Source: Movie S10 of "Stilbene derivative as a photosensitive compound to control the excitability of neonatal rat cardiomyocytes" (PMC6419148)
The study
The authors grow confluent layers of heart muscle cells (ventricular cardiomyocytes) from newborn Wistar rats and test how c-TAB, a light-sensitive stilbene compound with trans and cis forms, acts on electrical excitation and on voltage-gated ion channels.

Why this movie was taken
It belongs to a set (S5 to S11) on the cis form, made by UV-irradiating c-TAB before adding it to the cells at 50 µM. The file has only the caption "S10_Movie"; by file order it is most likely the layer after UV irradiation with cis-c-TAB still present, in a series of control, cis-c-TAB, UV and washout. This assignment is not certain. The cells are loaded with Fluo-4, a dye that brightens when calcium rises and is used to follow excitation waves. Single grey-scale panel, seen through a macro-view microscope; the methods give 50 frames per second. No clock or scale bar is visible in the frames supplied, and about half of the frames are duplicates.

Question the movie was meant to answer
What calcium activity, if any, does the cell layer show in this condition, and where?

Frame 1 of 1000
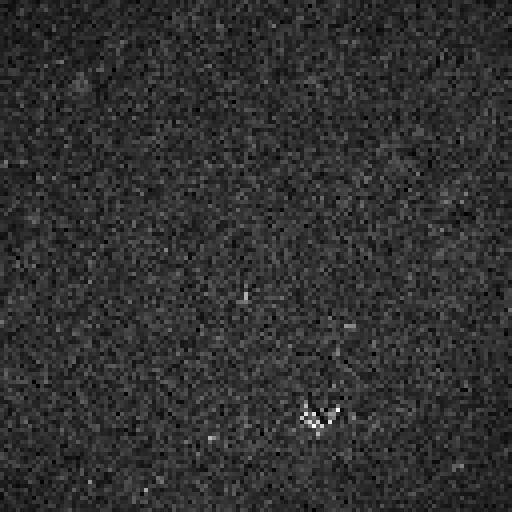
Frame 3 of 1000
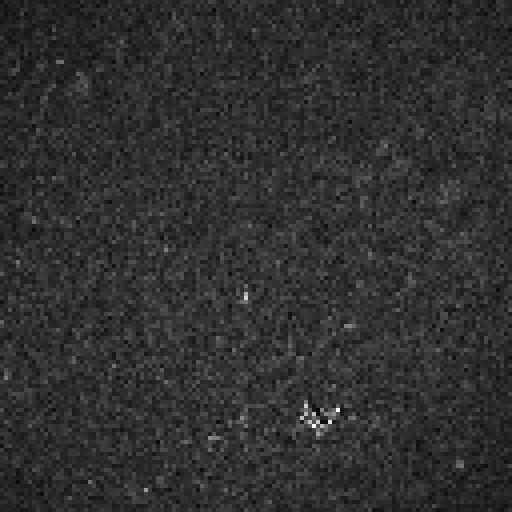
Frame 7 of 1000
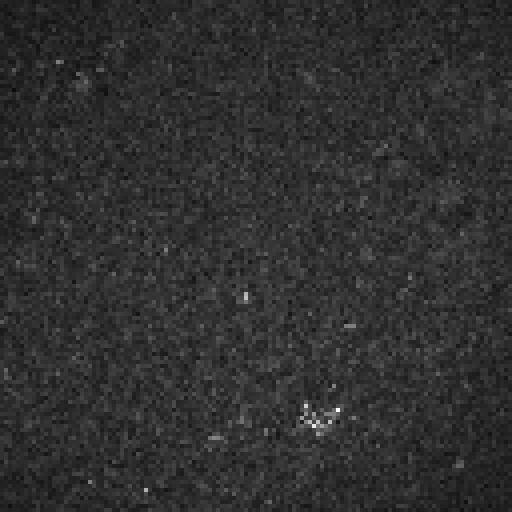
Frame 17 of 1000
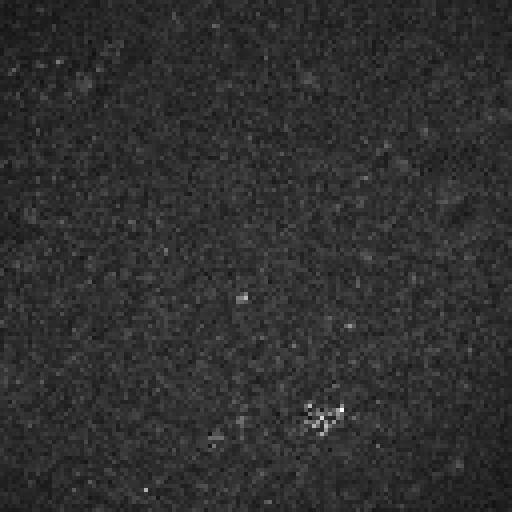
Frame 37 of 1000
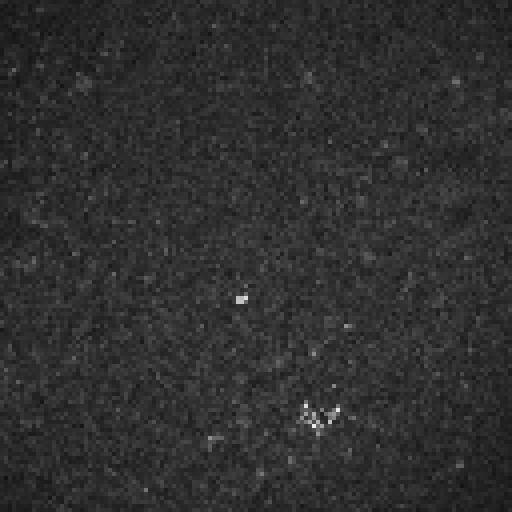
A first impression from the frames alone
Many local sites repeat at fairly regular, site-specific intervals, like a set of uncoupled slow calcium oscillators. In the supplied frames, several sites return in the same place at spacings that look too even for random blinking. The lower-margin point is lit around frames 1-29, 257-279, 485, 701-713 and 970 (gaps roughly 215-265 frames). The point above the steady upper-sheet point is lit around 86-115, 279-299, 457, 685 and 884 (roughly 180-230). The top-margin point is lit around 200, 428-435, 599-605 and 827-856 (roughly 170-240). The side-margin point is lit around 279-314, 599-628 and 941-970 (roughly 310-340). The site above the cluster usually repeats faster than any of these. The notes describe repeats mostly one site at a time. A release store that must refill gives each cell its own period, whereas a random telegraph pixel would give irregular gaps. The cells could be myocytes with overloaded stores. They could also be fibroblasts, which contaminate newborn heart cultures and can show slow calcium oscillations; weak coupling of such cells would explain why neighbours are never recruited. Timing comes from sparse frames, events may be missed, and sites were picked because they repeat.

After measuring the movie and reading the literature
Lone heart cells keep beating in silenced sheet
After a drug stops the calcium waves in one sheet of newborn rat heart cells, scattered cell-sized points keep flashing, some at steady rhythms of their own; 7 of 21 such points in the drug movie were already keeping their own beat before the drug was added.

The movie shows a sheet of newborn rat heart cells whose calcium waves have been stopped by 50 uM cis-c-TAB, followed by four more minutes of UV. No wave crosses the field, but the sheet is not silent: scattered points brighten, fade and brighten again.

What could not be tested should be said first. There are no cell markers, no block of stores or receptors, no time control and no second blocked dish. The cell type, the clock and the cause of any change are inferences.

The first reader's timings hold. Three named points repeat with interval CVs of 0.08-0.11; the side point gives two intervals only, and the point above the cluster loses its rhythm late. Of 100 strong sites, 28 fired at least four times; 17 of these 28 are more regular than random timing after correction, 11 are not, and the rest fired too seldom for this test. Events at four named sites stay within about a pixel, and pairs of sites show no shared phase.

The points belong to the cells, not the camera. The field is the dish of S8 and S9 turned by about 24 degrees, and 7 of 10 repeating S9 sites coincide with S10 sites, where chance gives 0.3.

The control recording changes the meaning. With waves running, 7 of 21 S9 oscillators already kept their own regular beat, at 74-143 frames beside neighbours at 152-182; 6 followed the wave and 8 could not be classed. Only 13 of all 625 control sites were so independent. All seven slowed under drug. One was followed through all three recordings at 103, 121 and 146 frames. Their pace is that of ordinary beating, so 'slow oscillators' misleads. Spontaneous beating of poorly coupled myocytes fits best.

Some results speak against a simple version. S10 sites as a group had not been independent in control: 79% of 19 had followed the wave, like random pixels. Many were quiet in S9, and S10 events rise more slowly and last twice as long as control beats. Store-driven release in some of them remains possible.

The paper reports waves as blocked, and Figure 4 is almost black here. I found no mention of residual beating. The biology is familiar: isolated cardiomyocytes differ widely in rhythm, and clusters beat more slowly than many members. What is left is a view of the same sites before and during block in one confluent layer.

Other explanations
1. Calcium-overloaded or drug-altered stores firing in myocytes (about 17% as main cause). For: Na and L-type currents are reported down about 90% and 80% at 60 uM trans-c-TAB; S10 events are slow and wide; many S10 sites were quiet in S9. Against: 7 of 21 S9 oscillators had their rhythm before drug, and all seven slowed. Not tested directly; it could hold for the new S10 sites.
2. Fibroblast oscillators (about 6%). For: they occur in such cultures. Against: event widths are near those of beats, 6 of 21 S9 sites were entrained by the wave in S8, and fibroblasts were reduced by pre-plating. The 7 independent sites are not individually proved to be myocytes.
3. Fixed hot or blinking sensor pixels (<1%). Against: 7 of 10 sites rotate and shift with the dish.
4. Random timing selected by eye (<2% for the group). Against: 17 of 28 after correction. It stays open for the other 11 and for sites with fewer events.
5. A common driver or lamp flicker (<2%). Against: pair phases near the shift null.
6. Moving bright debris: accounts for some elongated streaks in the variation map, not for repeating single pixels.

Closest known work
Nearest: PMC8178324 (opened in passages). Isolated beating mouse and human ES-derived cardiomyocytes have widely spread intervals; clusters synchronise at longer intervals than most single cells. Same: cell-specific rhythms, some faster than the coupled group. Differs: cells separated by enzyme. Left as new: the same sites seen before and during drug block inside one confluent rat layer.
PMC4452796 (opened in passages): says heterogeneous pacemaking of isolated newborn rat cardiomyocytes is well established; maps propagating activity.
PMC4807758 (opened in passages): AzoTAB reduces Na and Ca currents and spontaneous activity; no residual oscillators in the passages read.
PMC6438583 (opened in passages): same laboratory, loss of connectivity in fibroblast-rich layers; no rhythms of isolated cells in what was read.
PMC11351629 (opened in passages): calcium mapping, multiple wavelets under low osmolality.
PMC6419148: the source, opened.

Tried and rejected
- Sensor-fixed artefact: rejected by rotation registration. Shift-only registration failed, so same-pixel overlap at chance was expected.
- Random timing: rejected for 17 of 28 S10 and 15 of 17 S9 sites after correction; not rejected for the rest.
- Neighbour recruitment and shared clock: not found. Positive control: the same extraction finds the waves in S8 (594 sites with at least four events).
- 'S10 oscillators were independent in control': not true as a group, 79% of 19 mapped followed the wave against 81% of random pixels.
- 'At least ten of 21 S9 oscillators independent' by low correlation alone: too generous; three had the wave's period with a lag and two were irregular. The strict test leaves 7 of 21.
- 'Site above the cluster is faster than any other': wrong; fainter sites repeat every 80-145 frames.
- The 'steady' point is not an oscillator: it switches on near frame 50 and stays on.
- S11 could not be registered to S10, so single-cell recovery is untested.
- Last literature search refused for lack of quota.

